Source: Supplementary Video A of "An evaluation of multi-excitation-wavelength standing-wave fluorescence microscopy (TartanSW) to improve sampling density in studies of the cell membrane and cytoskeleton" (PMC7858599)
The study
The authors grow cells on a flat mirror and image them from above with a confocal microscope. Laser light reflected by the mirror forms a standing wave, so dye is excited only in thin, evenly spaced layers parallel to the mirror. They use three wavelengths, whose layers have different spacings, and evaluate this on a coated lens and on live and fixed cells.

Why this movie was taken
It tests the method on living cells over time. Live SKOV-3 cells (human ovarian cancer line) are stained with the membrane dye Lipilight 560. All three colours come from this one dye: blue is 488 nm excitation, green 514 nm, red 543 nm; overlap of all three looks white. The three are taken one after another, then merged. Single panel, 40x/0.8 water-dipping objective. The paper states 90 s intervals for 60 min; the file has only about 21 distinct frames, so some time points may be omitted. The printed clock runs from 00:00 to 60:00 (min:s). Scale bar 25 µm.

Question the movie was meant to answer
Can a living cell be followed this way for an hour, and does the membrane signal or its pattern change, and where?

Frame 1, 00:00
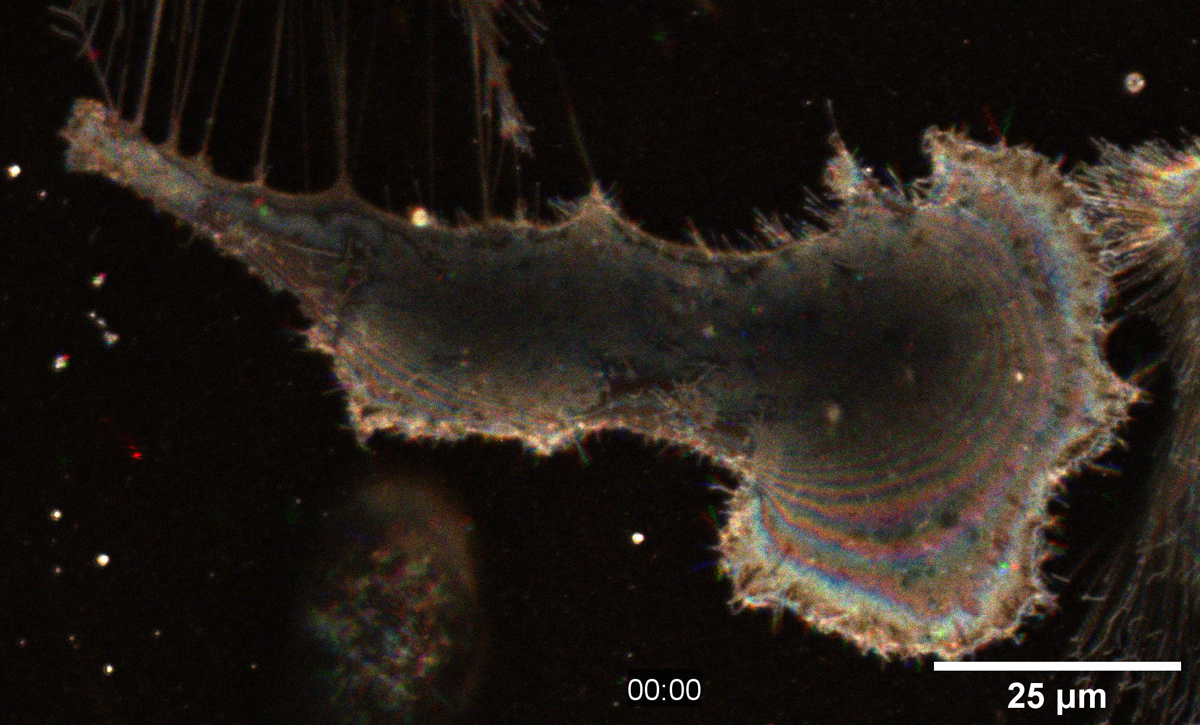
A SKOV-3 ovarian cancer cell is adhering to the mirror, its shape set by a balance between actin polymerisation pushing the margin outward and actomyosin contraction pulling against adhesions. Lipilight marks lipid membrane only, so actin, myosin and adhesions are inferred here. Because excitation is confined to thin layers, sloping membrane crosses them as contour bands, roughly one per 0.2 µm of height for each wavelength.

The cell is well spread and elongated, with a broad lamella at one end and a narrow tail at the other. Nested bands follow the lamella's edge, wide near the rim and crowded inward, so the upper membrane probably rises gently at first and then more steeply toward the thick body. The dim centre probably reflects membrane lying above the focal section, rather than membrane loss. Short spikes and small folds fringe the margin, probably filopodia and ruffles; some split by wavelength, as expected if they moved between the sequential exposures.

Straight strands meet the tail side at pointed tips separated by concave arcs, suggesting tension on retraction fibres or tethers to a neighbour. Fibre-rich neighbours lie beside the lamella, and the blurred, speckled body below is probably a rounded cell lying higher. The movie now tests whether this shape and membrane signal persist for an hour; one frame cannot show direction of migration.

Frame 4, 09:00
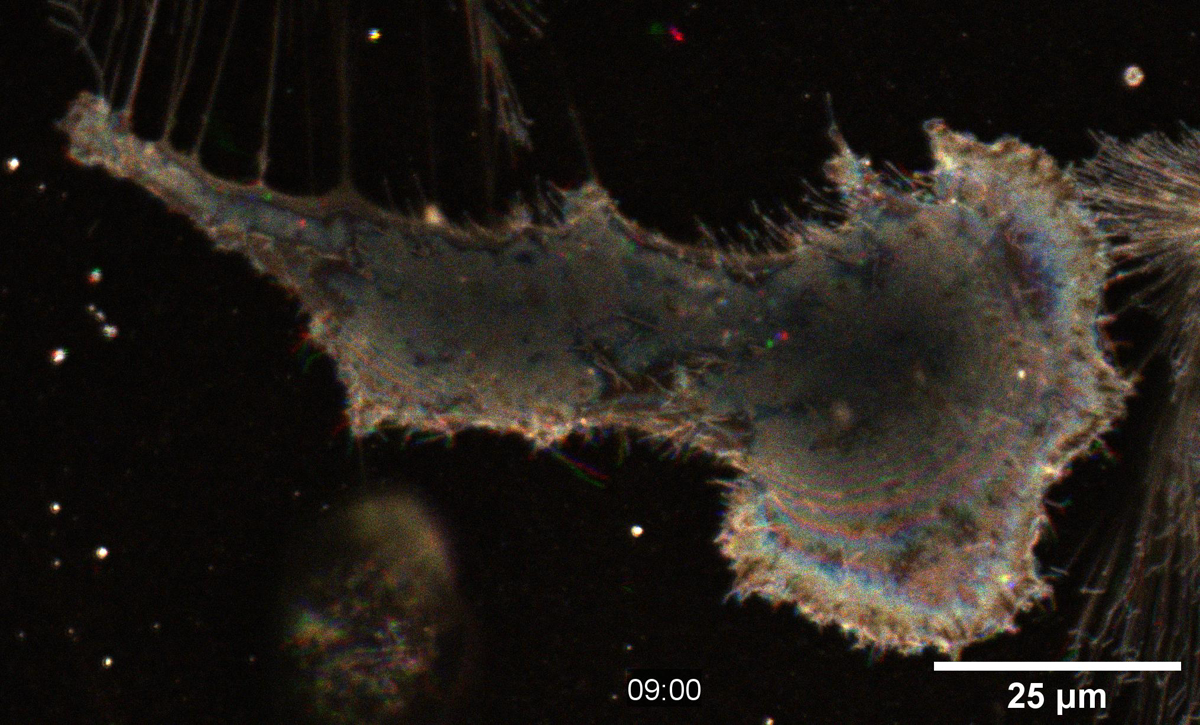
Over nine minutes the cell keeps most of its footprint but begins to yield on one side: the strand-bearing margin of body and waist moves inward by roughly 0.5-1 µm, as expected if contraction slightly outweighs adhesion there. The lamella edge, the tail tip and most taut strands nearly keep their places, while fine protrusions at the rim rearrange, several split by wavelength because they moved between exposures.

Inside, the contour bands fade progressively, first on the tail-side body and then along the lamella's outer flank, surviving best at its lower end. Meanwhile a dim patch behind the lamella's upper flank deepens and widens, probably because membrane shifted by about 0.1 µm or less from a bright layer into a dark one. The tail-side body brightens by about half, so its dimness was not membrane loss. Upper membrane leaving the section or dye uptake could contribute. Debris on the mirror blurs slightly, so focus also moved a little, but not closer to the basal membrane.

The neighbour's bright, banded edge gives way to bare radiating fibres, consistent with retraction. The rounded cell shows a smooth cap facing its strand from 06:00.

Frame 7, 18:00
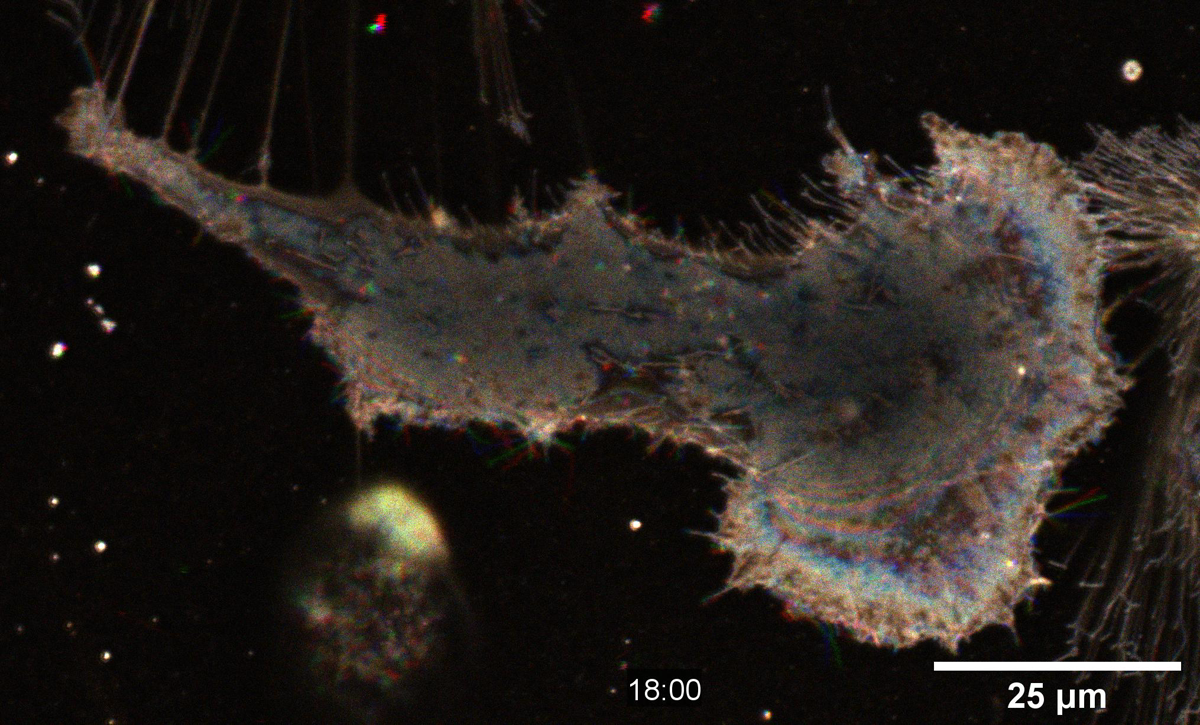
The cell probes around itself while its strand-bearing margin keeps giving way slowly, now about 1-2 µm inside its starting line; the lamella outline and tail nearly stay put. Filopodia keep forming and turning over. Along the body's lower margin, single thin spikes at changing angles give way to a fan from one point by 18:00. Their separated wavelengths show each sweeping or growing between exposures, probably by actin polymerisation and flexible bases.

Inside, the contour bands fade further, staying clear only at the lamella's lower end, and its dim centre fills with a nearly uniform signal. That even tone suits flat ventral membrane better than sloping dorsal membrane. Debris on the mirror is no sharper than before, so refocusing is an unlikely explanation, though dye uptake remains possible. Straight streaks and dark slits sharpen near the waist, where a dark gap persists, probably folds or lifted patches of ventral membrane.

The rounded cell's smooth cap changes wavelength balance, then brightens abruptly after 15:00: perhaps a bulging bleb, or dye entering a damaged cell. The neighbour's fibres largely keep their pattern, as retraction remnants attached to the mirror would.

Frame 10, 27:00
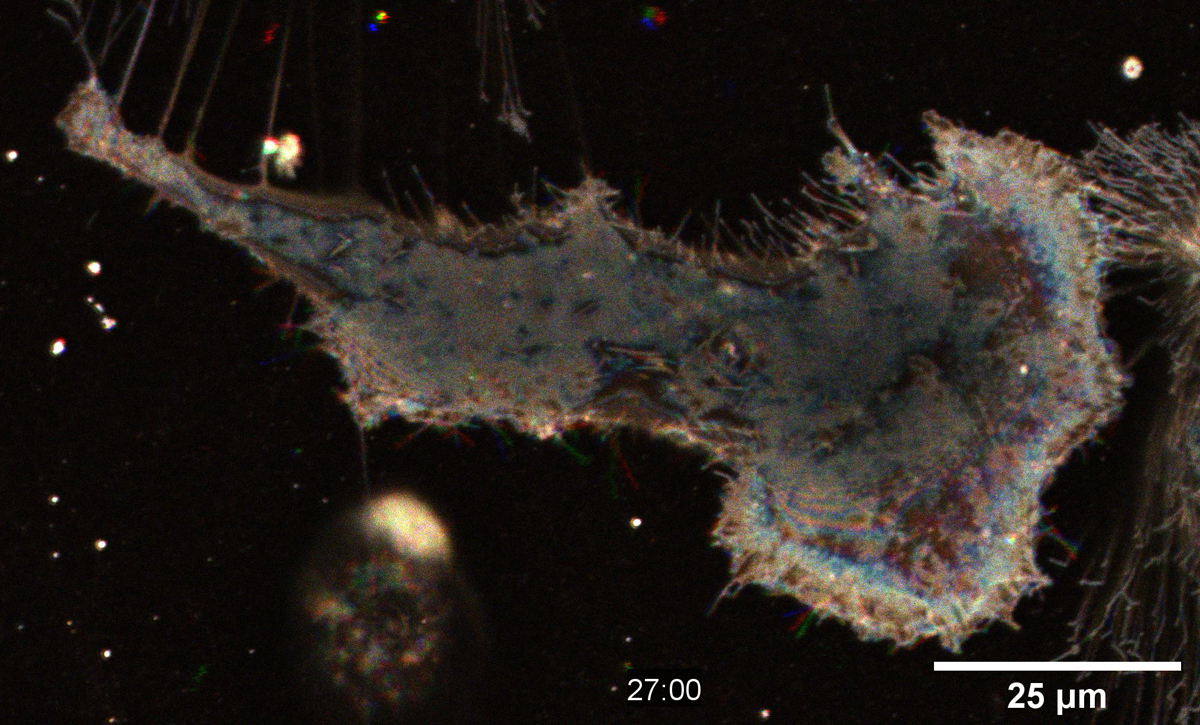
The membrane beneath the lamella is probably remodelled piecemeal while most of the rim keeps its grip on the mirror. The lamella outline and tail hold, but the smooth gradients behind the leading rim break into ragged, sharply bounded patches, obvious by 24:00 and dominated by 543 nm excitation. In the layers nearest the mirror, that balance would fit ventral membrane lifted to roughly 0.18-0.2 µm, next to more closely apposed membrane. Debris on the mirror sharpens by 27:00, so better focus helps reveal the patches, but focus or dye uptake alone would hardly give such local edges. A small ring-like fold also emerges near the waist by 27:00, possibly buckled membrane or a forming vacuole.

Along the tail side, the margin withdraws by up to another 0.7 µm, and the pointed foot of one broad, dim strand flattens into a smooth arc. The strand still reaches the cell faintly, so the membrane cone at its foot has probably relaxed or left the section rather than detached. Filopodia continue to turn over, with a brief burst at the body's tail-side corner around 24:00.

The rounded cell's cap stays bright while its wavelength balance keeps shifting; its persistence makes a short-lived bleb less likely.

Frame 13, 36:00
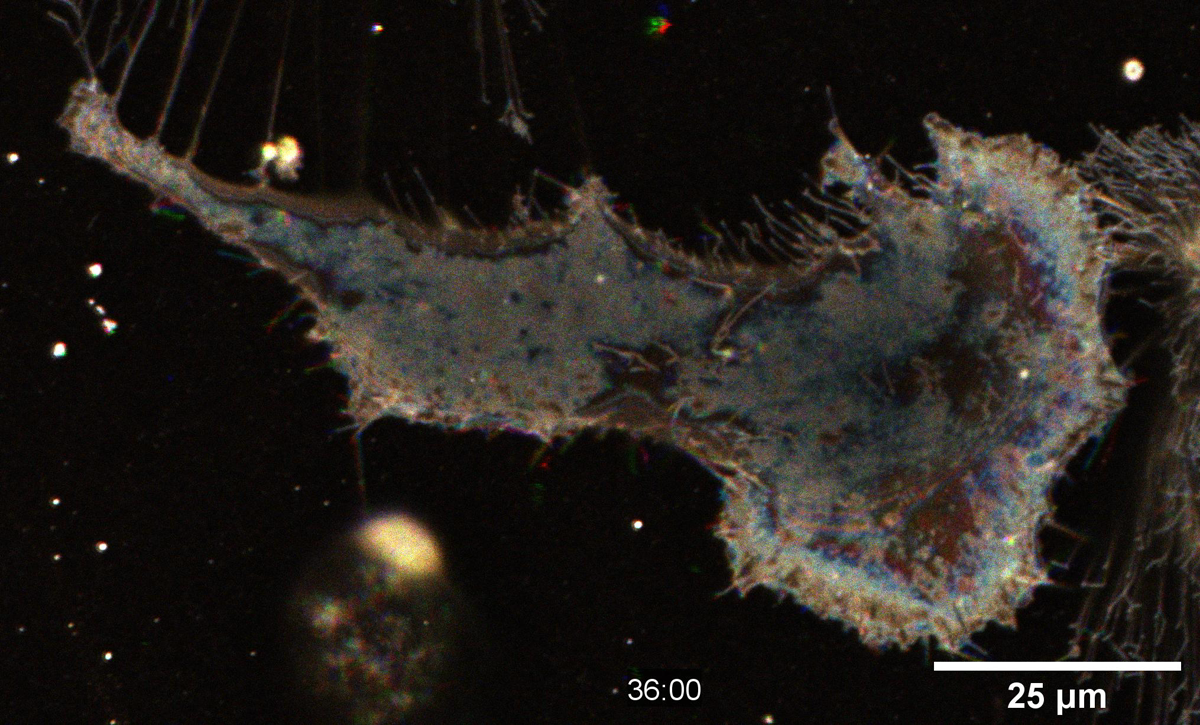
The cell stays anchored while its underside probably detaches and resettles patch by patch. Behind the lamella's upper flank and toward its centre, dark, 543 nm-dominated areas enlarge and merge from 30:00 on, while the fine contour bands shrink to a short set at the lamella's lower end. Debris on the mirror keeps the same sharpness throughout, so focus drift is not the cause. If this is ventral membrane, more of it now sits near the 0.2 µm dark layer, perhaps because local adhesions let go under tension. The waist gap also deepens, and along the tail-side margin scattered slits join into a nearly continuous boundary.

The ring-like fold survives at 30:00 but is replaced by straight, branching folds by 33:00. This favours buckled membrane over the vacuole I suggested. Several small dark spots in the body stay fixed, so remodelling is local.

Filopodia below the body still turn over. The strand toward the rounded cell bends, then straightens, and at 33:00 that cell's cap splits by wavelength, suggesting a loosely held cell rocking; its earlier wavelength shifts may partly reflect such movement.

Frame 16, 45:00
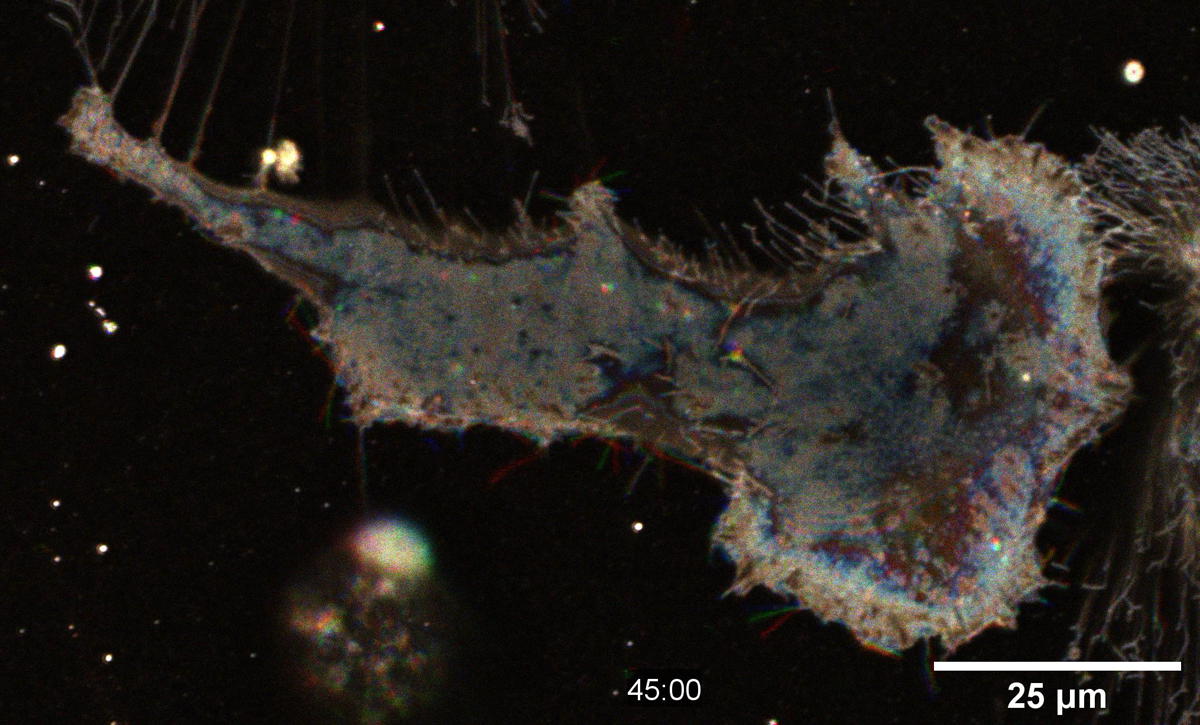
The cell's ventral membrane probably keeps resettling in patches while most of its margin stays anchored, and the change is now going both ways. Behind the lamella's upper flank, the dark areas persist as an irregular crescent reaching the centre. At its lower end, a brighter speckled patch appears in the dim zone by 42:00 and persists at 45:00, suggesting local return to a brighter layer. At the waist, 488 nm-rich signal enters part of the gap by 45:00. Wavelength balance alone cannot say whether that membrane rose or fell, so my earlier height estimate is only one possibility.

Folds near the waist change too: a new oblique one appears from 42:00, as expected if slack membrane buckles repeatedly. Meanwhile the body's small dark spots stay fixed.

Filopodia form successive, differently angled sets along the body's lower edge. There the concave waist margin next to the lamella also creeps outward by about 1 µm, so a small local advance accompanies the probing. The rounded cell's cap splits by wavelength at 39:00 and again at 45:00, supporting loose rocking on its persistent strand.

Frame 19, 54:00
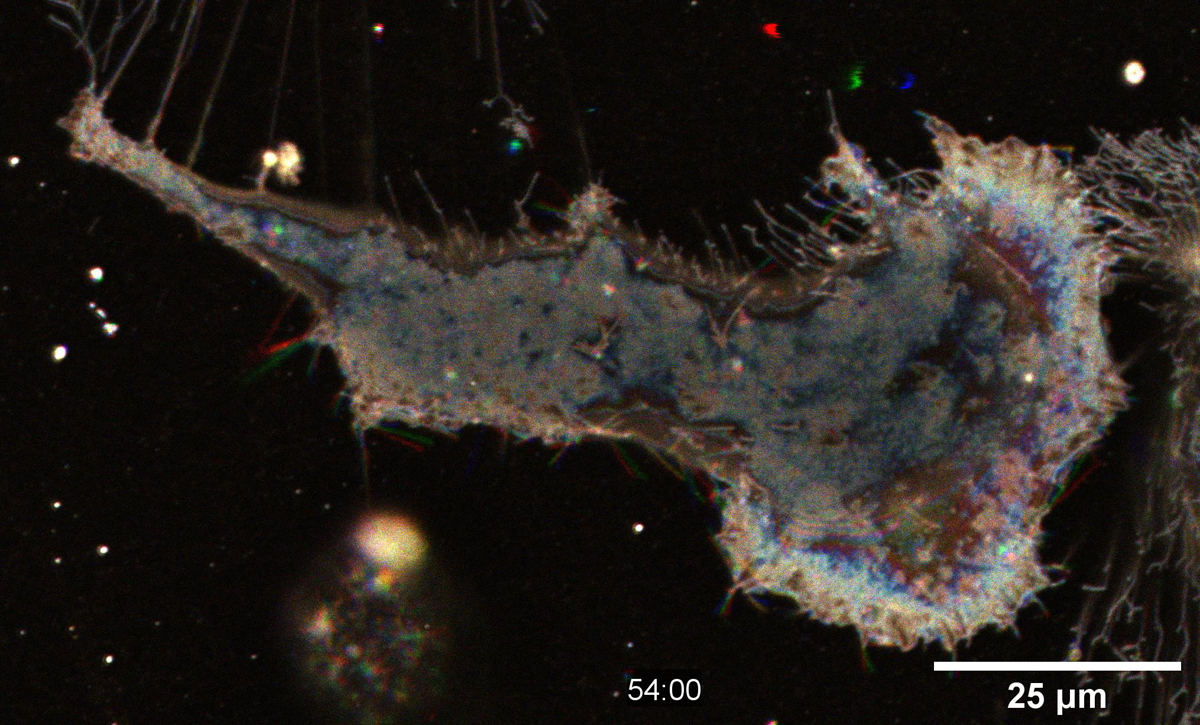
The cell is probably resettling the lifted membrane at its waist. The 488 nm-rich signal that entered the gap at 45:00 was the start: even-toned membrane advances through it by 48:00 and 51:00, leaving a narrow dark arc near the lower margin by 54:00. The refilled area gradually approaches the wavelength balance of the body on either side, which suggests a return to the same height, although dye data alone cannot show that adhesions re-formed. The oblique waist fold fades meanwhile, and a small leftover hole becomes a branched fold, as if slack membrane were gathering there.

Elsewhere the membrane still shifts. The tail-side boundary becomes scalloped and its rim widens slightly, probably by local lifting. A straight crease sharpens in the lamella's upper dark patch, while even-toned membrane reclaims part of the dark crescent toward the centre. The cell also begins to brighten generally, the lamella's lower rim by about a fifth since 45:00, while debris on the mirror does not; more dye or more membrane in the bright layers could explain this.

The outline holds as filopodia turn over, with a fresh burst at the body's tail-side corner by 54:00.

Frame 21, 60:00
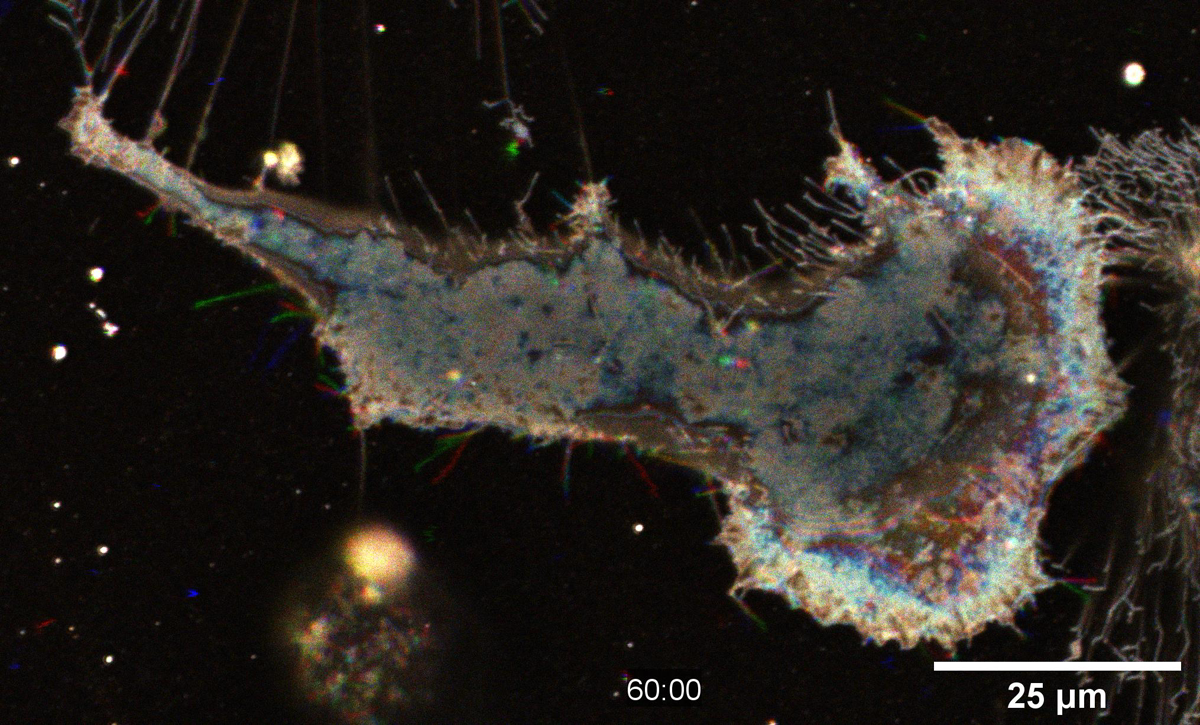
The cell is probably smoothing out slack ventral membrane while its margin stays anchored. The branched waist fold thins by 57:00 and is almost gone at 60:00, leaving faint lines in an even sheet, so the gathering I suggested was temporary. The narrow dark arc below it remains. In the lamella, even-toned membrane takes more of the dark crescent toward the centre, but a short dark slit opens there, so local buckling or lifting continues.

The whole cell brightens, its lower lamella rim now about 40% above 45:00. The neighbour's fibres gain about a fifth while mirror debris barely changes, so dye loading is more likely than a focus or laser change.

Filopodia are sparse at the tail-side corner at 57:00, then long and splayed by wavelength at 60:00, consistent with bursts of probing. The rounded cell's cap splits at 57:00, then realigns slightly displaced, again fitting rocking on a tether.

Over the hour, the strand-bearing margin withdrew about 2-3 µm and the opposite waist margin advanced about 2 µm, while lamella and tail kept their ground and most contour bands gave way to shifting patches. Membrane dye alone cannot separate adhesion turnover, contractility and light-induced stress as causes.

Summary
A spread cell balances actin-driven protrusion against contraction and adhesion. Here those forces are inferred, because Lipilight shows only membrane. The SKOV-3 cell kept its lamella and tail in place for 60 min while filopodia turned over, but its strand-bearing margin withdrew by about 2-3 µm, mostly in the first half hour, and the opposite waist margin later advanced by about 2 µm. At 00:00, nested contour bands probably traced upper membrane sloping up from the lamella's rim, around a dim centre. By 18:00 these bands had faded except at the lamella's lower end, and the centre had gained an even signal, probably from ventral membrane. Sharply bounded, 543 nm-dominated patches formed behind the rim by 24:00 and merged into larger areas by 36:00, probably as membrane shifted locally relative to the mirror. Change then ran both ways: even-toned membrane entered the waist gap from 45:00 and mostly filled it by 54:00, and it reclaimed part of the lamella's dark crescent by 60:00. Straight folds appeared and vanished near the waist, suggesting slack membrane that buckled and smoothed. A neighbour appeared to withdraw early, leaving fibres. From about 48:00 the whole cell brightened.

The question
The movie answers this partly. It clearly shows that this cell can be followed for an hour: it stays well spread, losing only about 4% of its visible area, filopodia remain active, and membrane signal persists and even rises. The pattern clearly changes, mainly in the lamella (00:00, 18:00, 36:00), at the waist (36:00, 45:00, 60:00) and along the strand-bearing margin, where a scalloped boundary forms. The cause is not settled. Debris on the mirror blurs slightly up to about 18:00, sharpens by 27:00 and then stays constant, so focus may contribute to the early loss of bands but not to the patches, refilling and brightening after 27:00. Dye uptake could explain the broad brightening, but not easily the local, reversible patches. Absolute heights are ambiguous, fast filopodia separate by wavelength, and one cell without an unilluminated control cannot exclude light stress.

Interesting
1. The waist gap refills while the nearby lower margin creeps outward. Lifted ventral membrane may be settling back, with or without new adhesions. I am moderately sure of the local change, less of its direction. Paxillin imaging by TIRF with interference reflection, with and without myosin inhibition, would test this.

2. Many spikes on the strand-bearing margin keep their wavelengths overlapped, while those on the opposite margin often split. The first may be adherent retraction fibres, which would fit the slow withdrawal of that margin, and the second free, probing filopodia. The mobility difference is fairly clear; their identities are a guess. Simultaneous-wavelength imaging of actin, myosin-X and integrins could separate them.

3. The rounded cell's cap brightens abruptly after 15:00, stays bright and shifts position. It may be a persistent bulge, dye entering a damaged cell, or a loosely held cell rocking into the section. I am unsure which. A viability dye, annexin V and z-stacks would distinguish these.

